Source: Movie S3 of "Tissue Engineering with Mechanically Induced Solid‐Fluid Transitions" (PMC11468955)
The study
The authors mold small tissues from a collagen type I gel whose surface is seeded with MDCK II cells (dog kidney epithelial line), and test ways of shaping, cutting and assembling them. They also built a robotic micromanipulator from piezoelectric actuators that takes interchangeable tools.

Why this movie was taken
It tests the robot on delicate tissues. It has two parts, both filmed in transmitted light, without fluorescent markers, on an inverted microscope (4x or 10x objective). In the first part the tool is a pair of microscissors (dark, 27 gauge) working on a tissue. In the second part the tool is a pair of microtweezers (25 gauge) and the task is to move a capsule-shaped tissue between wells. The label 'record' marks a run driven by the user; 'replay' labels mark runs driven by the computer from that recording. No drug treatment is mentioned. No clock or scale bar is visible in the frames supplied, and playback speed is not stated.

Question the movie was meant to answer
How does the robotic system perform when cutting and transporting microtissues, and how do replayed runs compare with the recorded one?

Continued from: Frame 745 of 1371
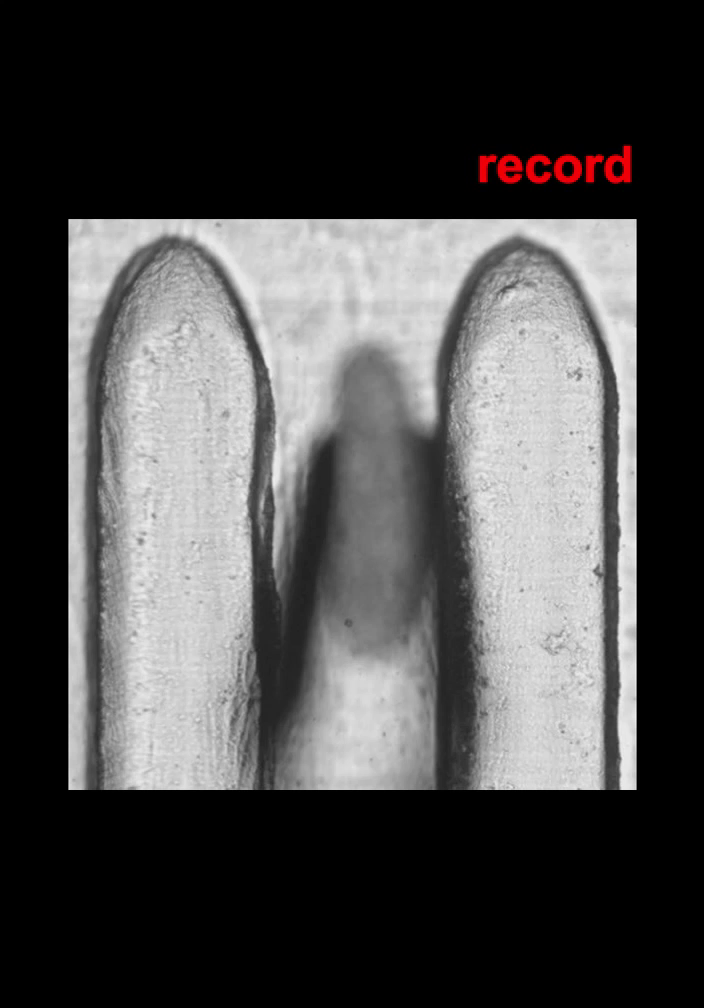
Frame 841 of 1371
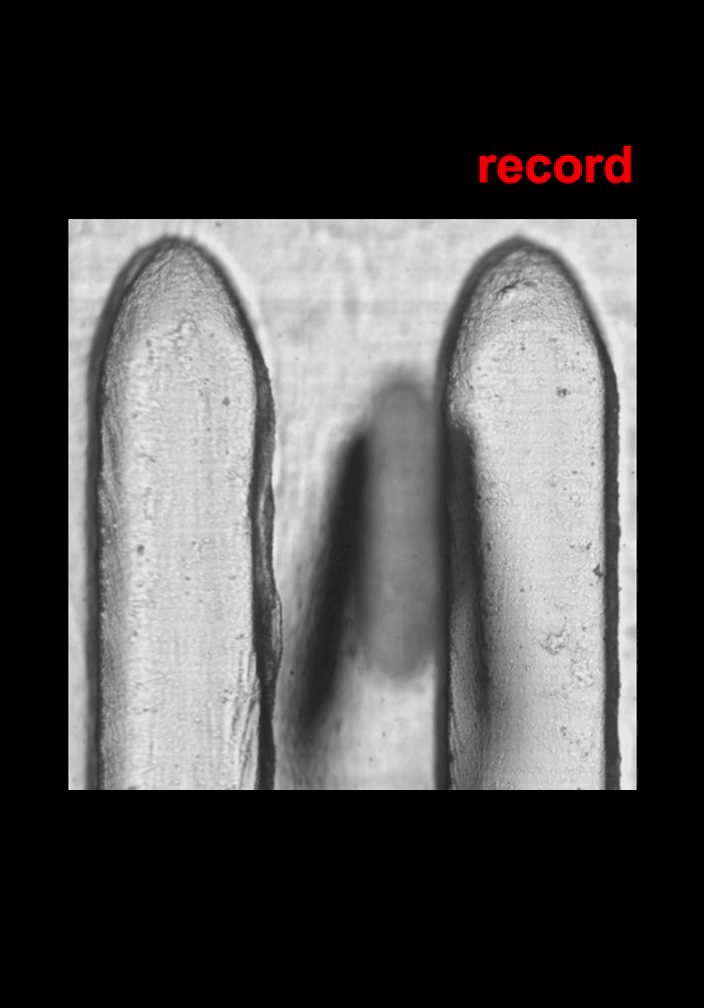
The capsule survives a full transfer and release, then is gripped again. Lowered into the receiving well, it comes back into focus with a continuous rim and two rounded ends, so the narrowed free end seen during transport was not lasting damage to the gel. As the jaws open, the capsule swings toward the wall between the wells. It looks shortened and its near end blurs, so it probably tilts while clinging briefly to one jaw. It then regains its length and sharpens as it settles, and it stays behind when the tweezers withdraw. Any adhesion between cells and metal is therefore weak.

The jaws re-enter, overlap one flank and spread without shifting the capsule appreciably. They then grip it and lift it back over the dividing wall, all still within the recorded run. Between the jaws its visible width is roughly a tenth to a sixth less than at rest, while the free end keeps nearly its resting width. The jaws therefore indent the soft flanks locally or overlap their curved edges. No pinch mark remains after the release, which fits a moderate squeeze and quick elastic recovery of the collagen. No shed sheet is visible, but transmitted light cannot show whether cell junctions or viability suffered.

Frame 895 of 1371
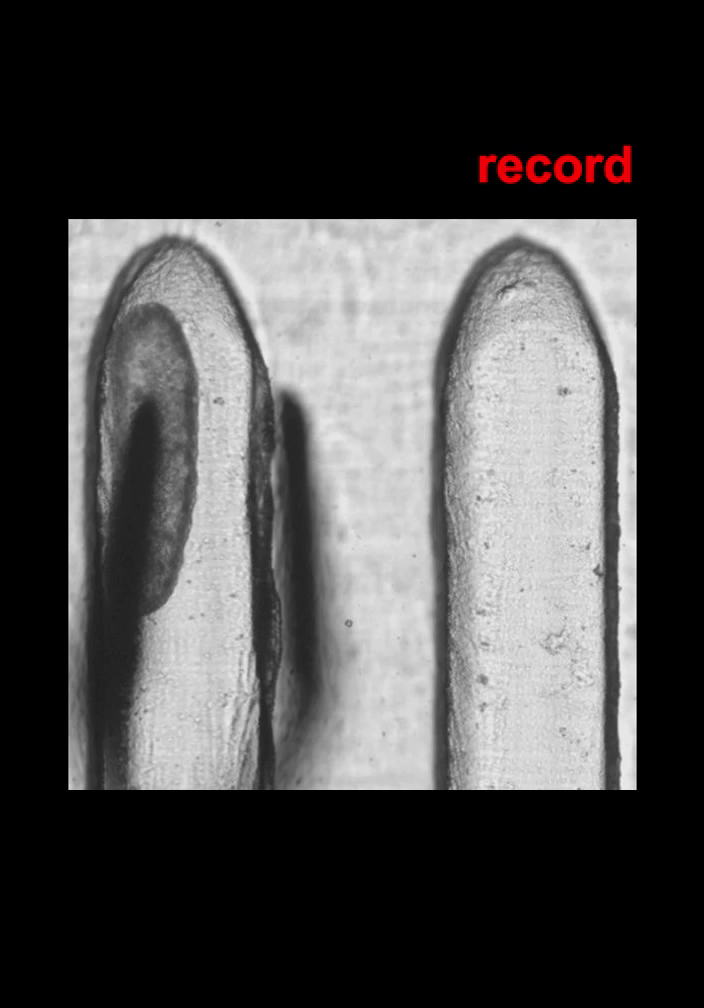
The capsule withstands the return trip and settles again as one intact body. It comes down blurred into the well it started from, then sharpens between the jaws with a continuous epithelial rim and both ends rounded. When the jaws spread, it moves sideways with the one nearer the outer wall, probably through brief adhesion or fluid drawn along by the tool. A gap then opens, so this contact is weak, and the capsule stays put as the jaws rise and one passes above it.

Once released, it looks slightly wider at almost the same length, which favours quick elastic recovery of the collagen from a squeeze, although rolling about its long axis could look similar. The spreading jaws also bow the dividing wall as far as the neighbouring well, and it springs back, so the wells are themselves soft. That compliance probably limits force on the tissue. No torn cell sheet is visible.

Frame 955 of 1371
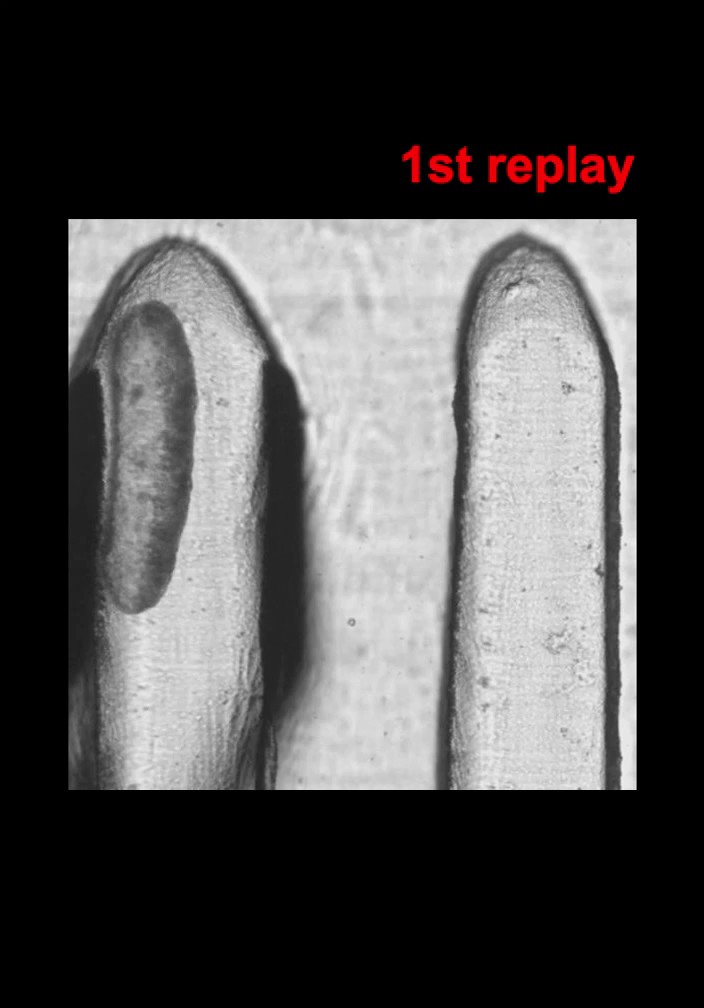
The capsule rests unchanged between runs, then is bracketed again as the first replay repeats the approach of the recorded run. It stays against the outer wall with a continuous rim as the jaws back out, so it has come free of the metal. A dark fleck near its closed-end tip also keeps its place, so the capsule has not rolled noticeably.

When the jaws return, one briefly hides part of the flank nearest the outer wall, as before. They then spread and uncover a smooth flank without carrying the tissue along. The soft well takes this load instead: both its walls bow outward, and the push narrows the neighbouring well across the gel between them.

The wide opening probably lets a fixed path tolerate small differences in where the capsule settled. The replay has not yet gripped it, so its reliability in transport is still untested, and transmitted light cannot reveal junction damage.

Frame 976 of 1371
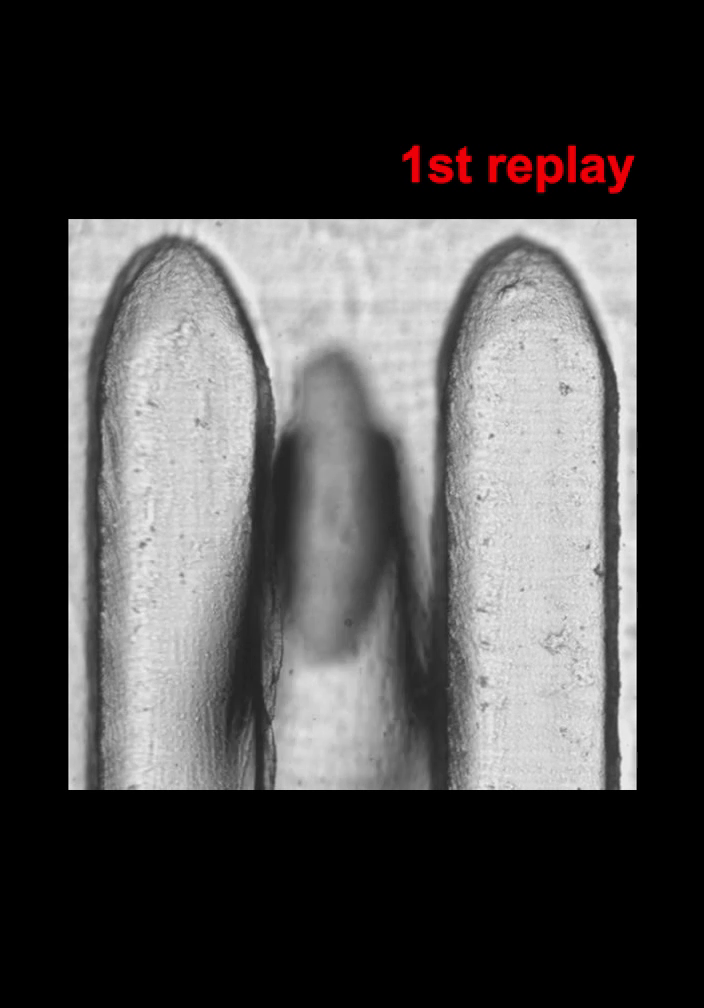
The first replay now grips the capsule and lifts it clear, and the tissue again behaves as a passive, cohesive elastic body. The closing jaws swing it off the outer wall to the well's midline and upright, as in the recorded run, and shift it slightly toward the open end. It turns without folding or visible stretching, so the collagen network probably spreads the squeeze through the gel and the thin cell layer bears little load alone.

The capsule then blurs while specks on the well floor stay sharp through its image, confirming that it rises before crossing sideways over the dividing wall. It leaves no obvious cell sheet behind, so adhesion to the well is still weak after its earlier return there. Both ends stay aligned with the gripped middle, although the free end again looks narrower.

The bowed well walls spring back and the neighbouring well regains its width, showing elastic compliance. Release remains untested in this replay, and blur hides any epithelial damage.

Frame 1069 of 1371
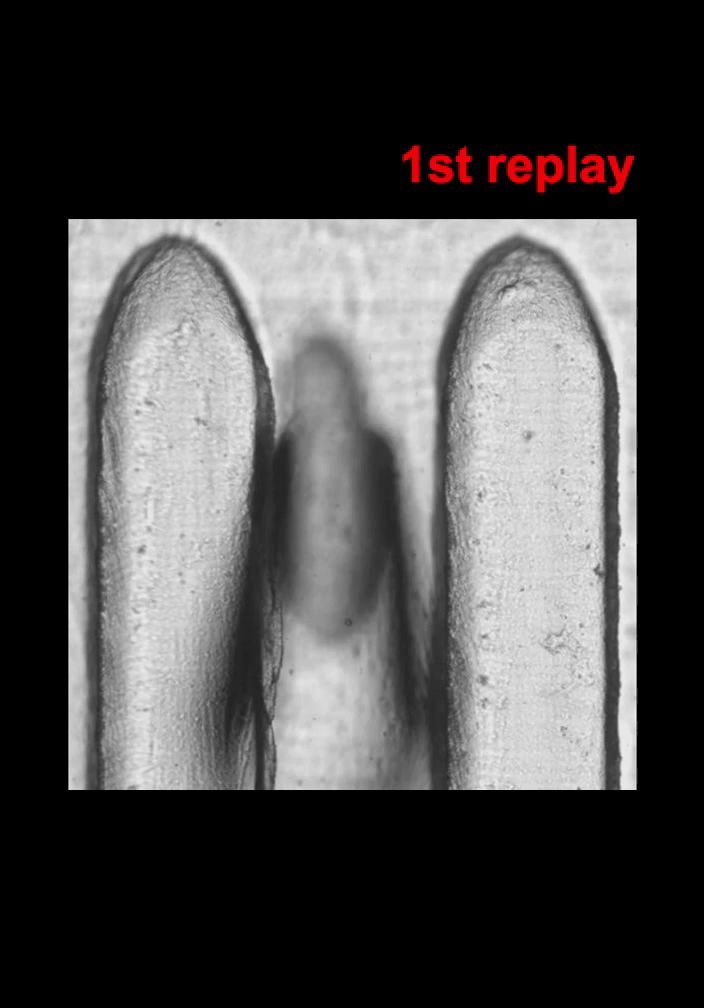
The capsule completes a full transfer, release and second pickup under computer control, still as one cohesive body. Lowered into the receiving well, it swings toward the dividing wall with one opening jaw, probably through brief adhesion or dragged fluid, as in the recorded run. It then stays behind, sharp, rounded and continuous-rimmed, when the tweezers withdraw, so the narrowed end seen in transit was again not lasting damage and the collagen has probably recovered elastically.

The second pickup differs from the recorded one. As the returning jaws bracket it and spread, the capsule already moves off the dividing wall to near the midline, still tilted, probably pushed or drawn by the nearer jaw; in the recorded run it stayed beside that wall until gripped. The closing jaws then only straighten it before carrying it over the wall toward its original well. Its free end projects slightly further beyond the jaw tips than on the outward trip, and clearly further than on the recorded return, so the fixed path tolerates a shift in grip position, helped by the capsule's compliance and uniform sides.

A dark fleck on the receiving well's floor has disappeared and a similar one now lies nearby. It is probably loose debris dragged by the tissue, although a shed cell clump is possible. No sheet-like loss is visible, but junction damage would not show.

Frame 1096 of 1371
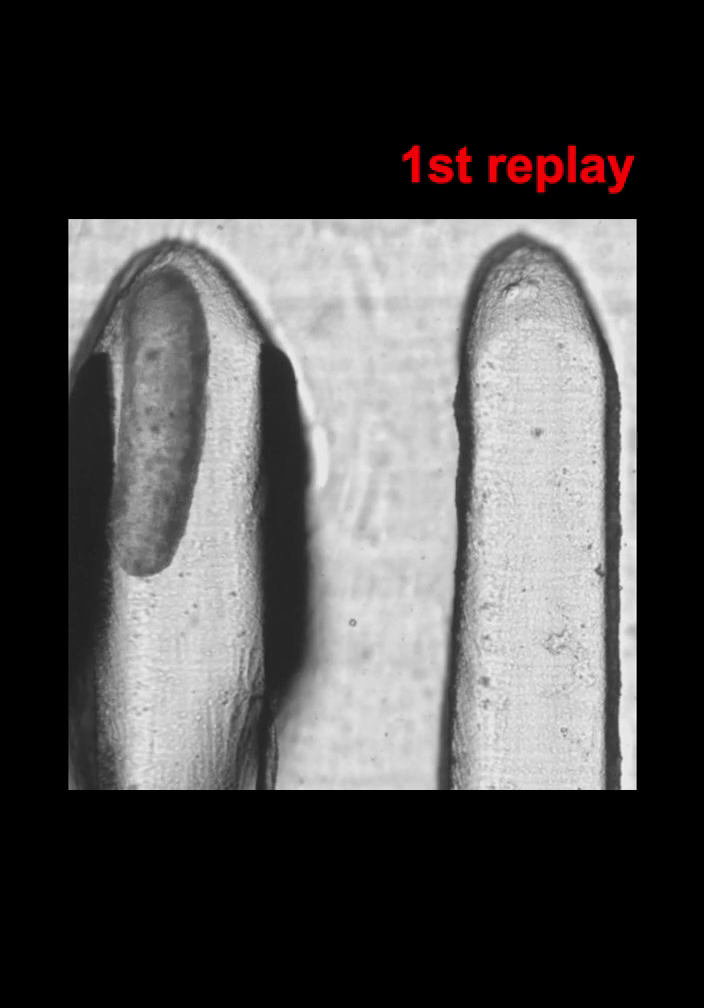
The capsule completes the first replay's return trip and is let go in its original well, still one cohesive body. It crosses the dividing wall quickly, then comes down more gradually, regaining a sharp rim and mottled cell texture. Both ends are rounded, so the narrowed free end was again temporary.

When the jaws spread, the capsule shifts toward the outer wall, as in the recorded run. This time its end nearer the well opening still meets the outer jaw while a gap opens along the other half, leaving the capsule tilted. Adhesion is probably local and weak, although fluid drawn along by the jaw could also swing it. It widens slightly with little change in length, fitting elastic recovery of the collagen.

The soft wells bow again and the emptied neighbour narrows. No cell sheet is left there, but junction damage would not show, and full detachment awaits withdrawal of the jaws.

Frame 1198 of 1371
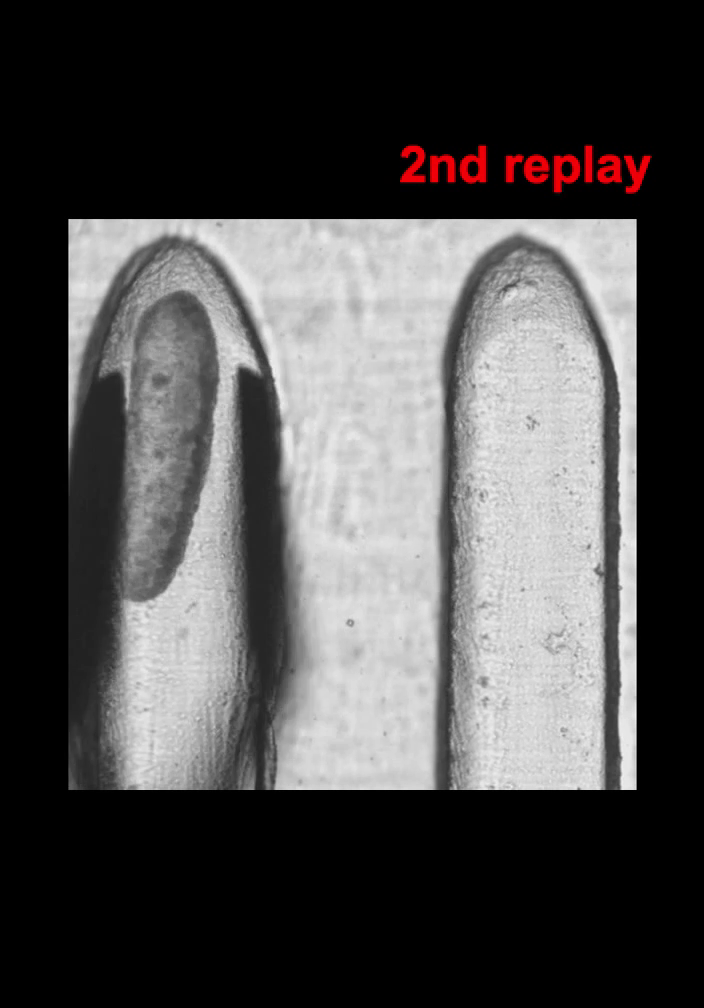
The capsule comes free of the tweezers at the end of the first replay, and the second replay brackets it again without having gripped it. As the jaws narrow and lift away, they draw it a short way toward the well's open end, about a twentieth of its length, still tilted, and then leave it behind. The remaining contact was therefore weak: probably slight adhesion of the cell surface to metal, friction or fluid drag. The capsule barely moves between the runs.

The new run thus meets the capsule in a slightly different place from where it was let go. The returning jaws overlap its near end, come down into focus, then spread wide. The soft walls bow and the neighbouring well narrows, as in the earlier runs, while the capsule stands clear of both jaws, displaced a little from the outer wall. As the jaws start to close, the outer one meets its near end while the far end stays off the wall, so it turns as one stiff body. A dark fleck keeps its place on it, so there is no obvious roll; the crisper rim and cell texture could reflect a small lift or tilt. The walls have largely recovered by then, and no torn epithelium is visible.

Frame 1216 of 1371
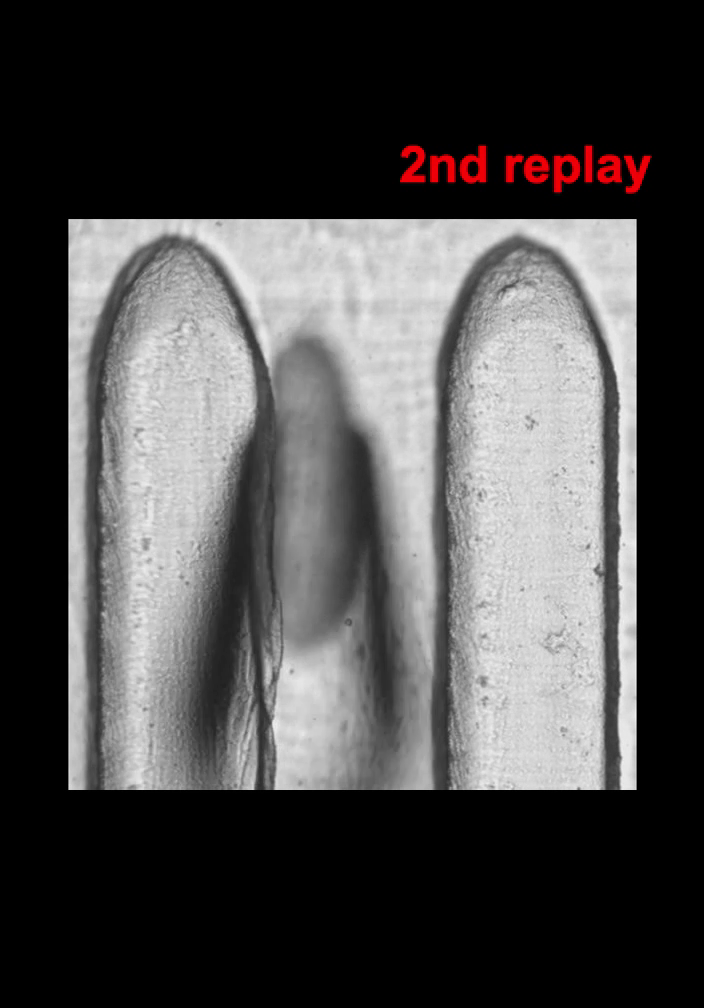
The second replay grips the capsule and lifts it onto its outward trip, and the soft gel again follows the tool as one body. As the jaws close, the tilted capsule swings upright and moves toward the well's open end along with the jaw tips, with no folding and nearly the same length. The closing jaws therefore correct its offset and tilt from the last release, probably because its straight flanks let it align while the collagen network shares the squeeze.

The same dark fleck is visible on it just after gripping, so it has not rolled much. It then rises, its cell texture blurring while floor specks stay sharp through it, and swiftly crosses the near wall of the gel divider. It comes away without lag or an obvious cell sheet left behind, so repeated handling and rest have not produced firm adhesion. The free end narrows again, probably from squeezing or tilt. Blur hides any epithelial damage, and release remains untested.

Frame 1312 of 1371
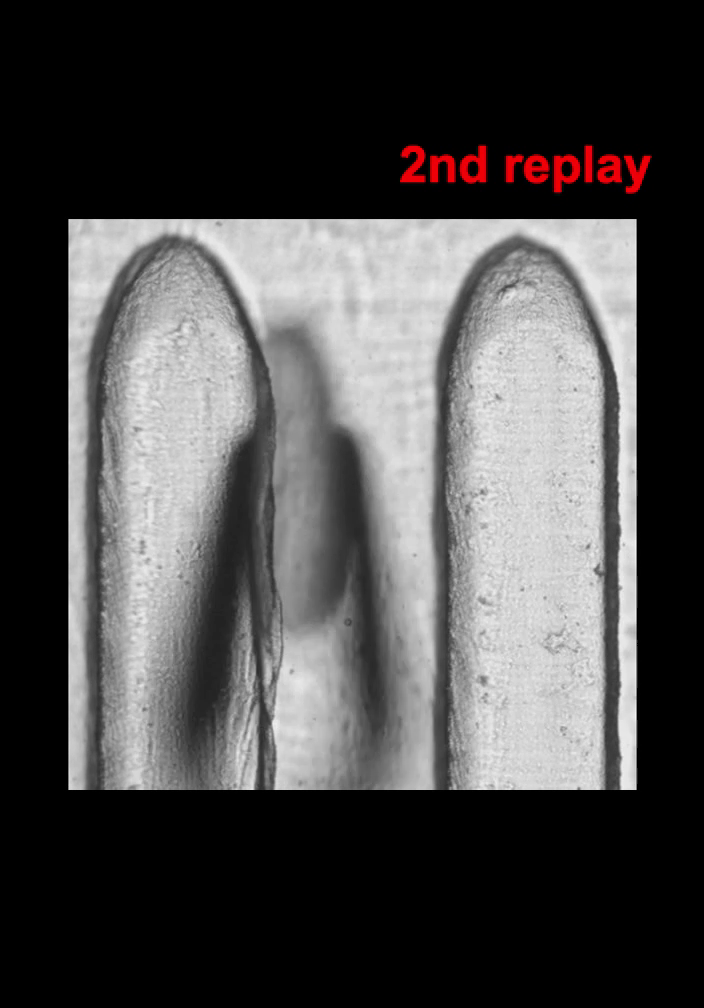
The capsule completes the second replay's outward transfer, is released and gripped again, and is now crossing back over the gel divider as one cohesive body. As it settles, its rim and mottled cell texture sharpen and both ends are rounded, so the narrowed end in transit was again temporary. This release is cleaner than the earlier ones: the jaws open very wide, yet the capsule stays near the well's midline rather than swinging toward the dividing wall. Adhesion to metal and fluid drag were therefore too weak here to move it, and a dark spot that keeps its place argues against rolling.

The returning jaws bracket it without shifting it. As they close and draw back toward the open end, the capsule follows only part of the way, so its free end projects nearly a third of its length beyond the jaw tips, against about a quarter on the outward trip. It keeps that overhang while lifted, so it does not visibly slip in the grip. Its compliance and straight flanks probably let the grip absorb this offset. A floor speck beneath it seems to have gone, probably loose debris picked up or displaced; no cell sheet is left behind. Blur still hides epithelial damage, and the final release is pending.

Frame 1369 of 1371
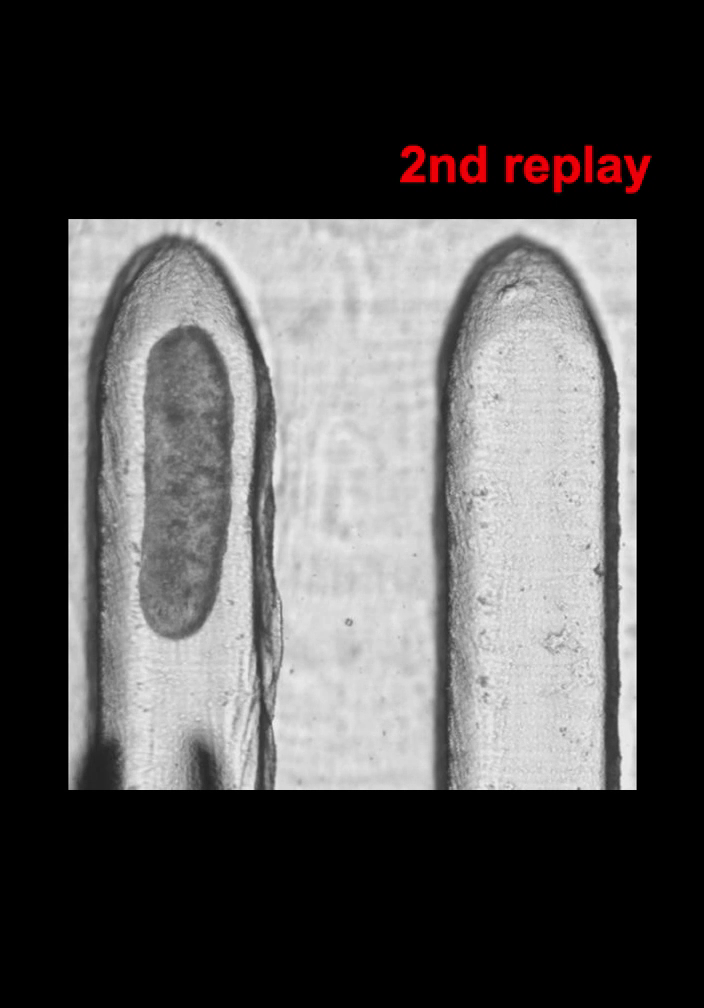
The capsule completes the second replay's return trip and ends free in its original well, still one cohesive body. It descends between the jaws and sharpens. As they spread, it shifts toward the outer wall, its near end held against the outer jaw, while the soft wells bow and the empty neighbour narrows. As the jaws narrow and back out, they draw it back toward the midline and the open end. It briefly looks shorter and blurred, so it is probably tilted or lifted by weak contact with metal, then regains its length, drops into focus and stays behind.

Across one recorded and two replayed round trips, the gel keeps its shape, with no obvious tear or shed sheet. Its resting place varies, probably because adhesion and fluid drag at release are uncontrolled, yet the wide jaw opening and compliant gel absorbed these offsets. Two successful replays cannot establish a failure rate, and transmitted light leaves junction integrity and cell viability untested.

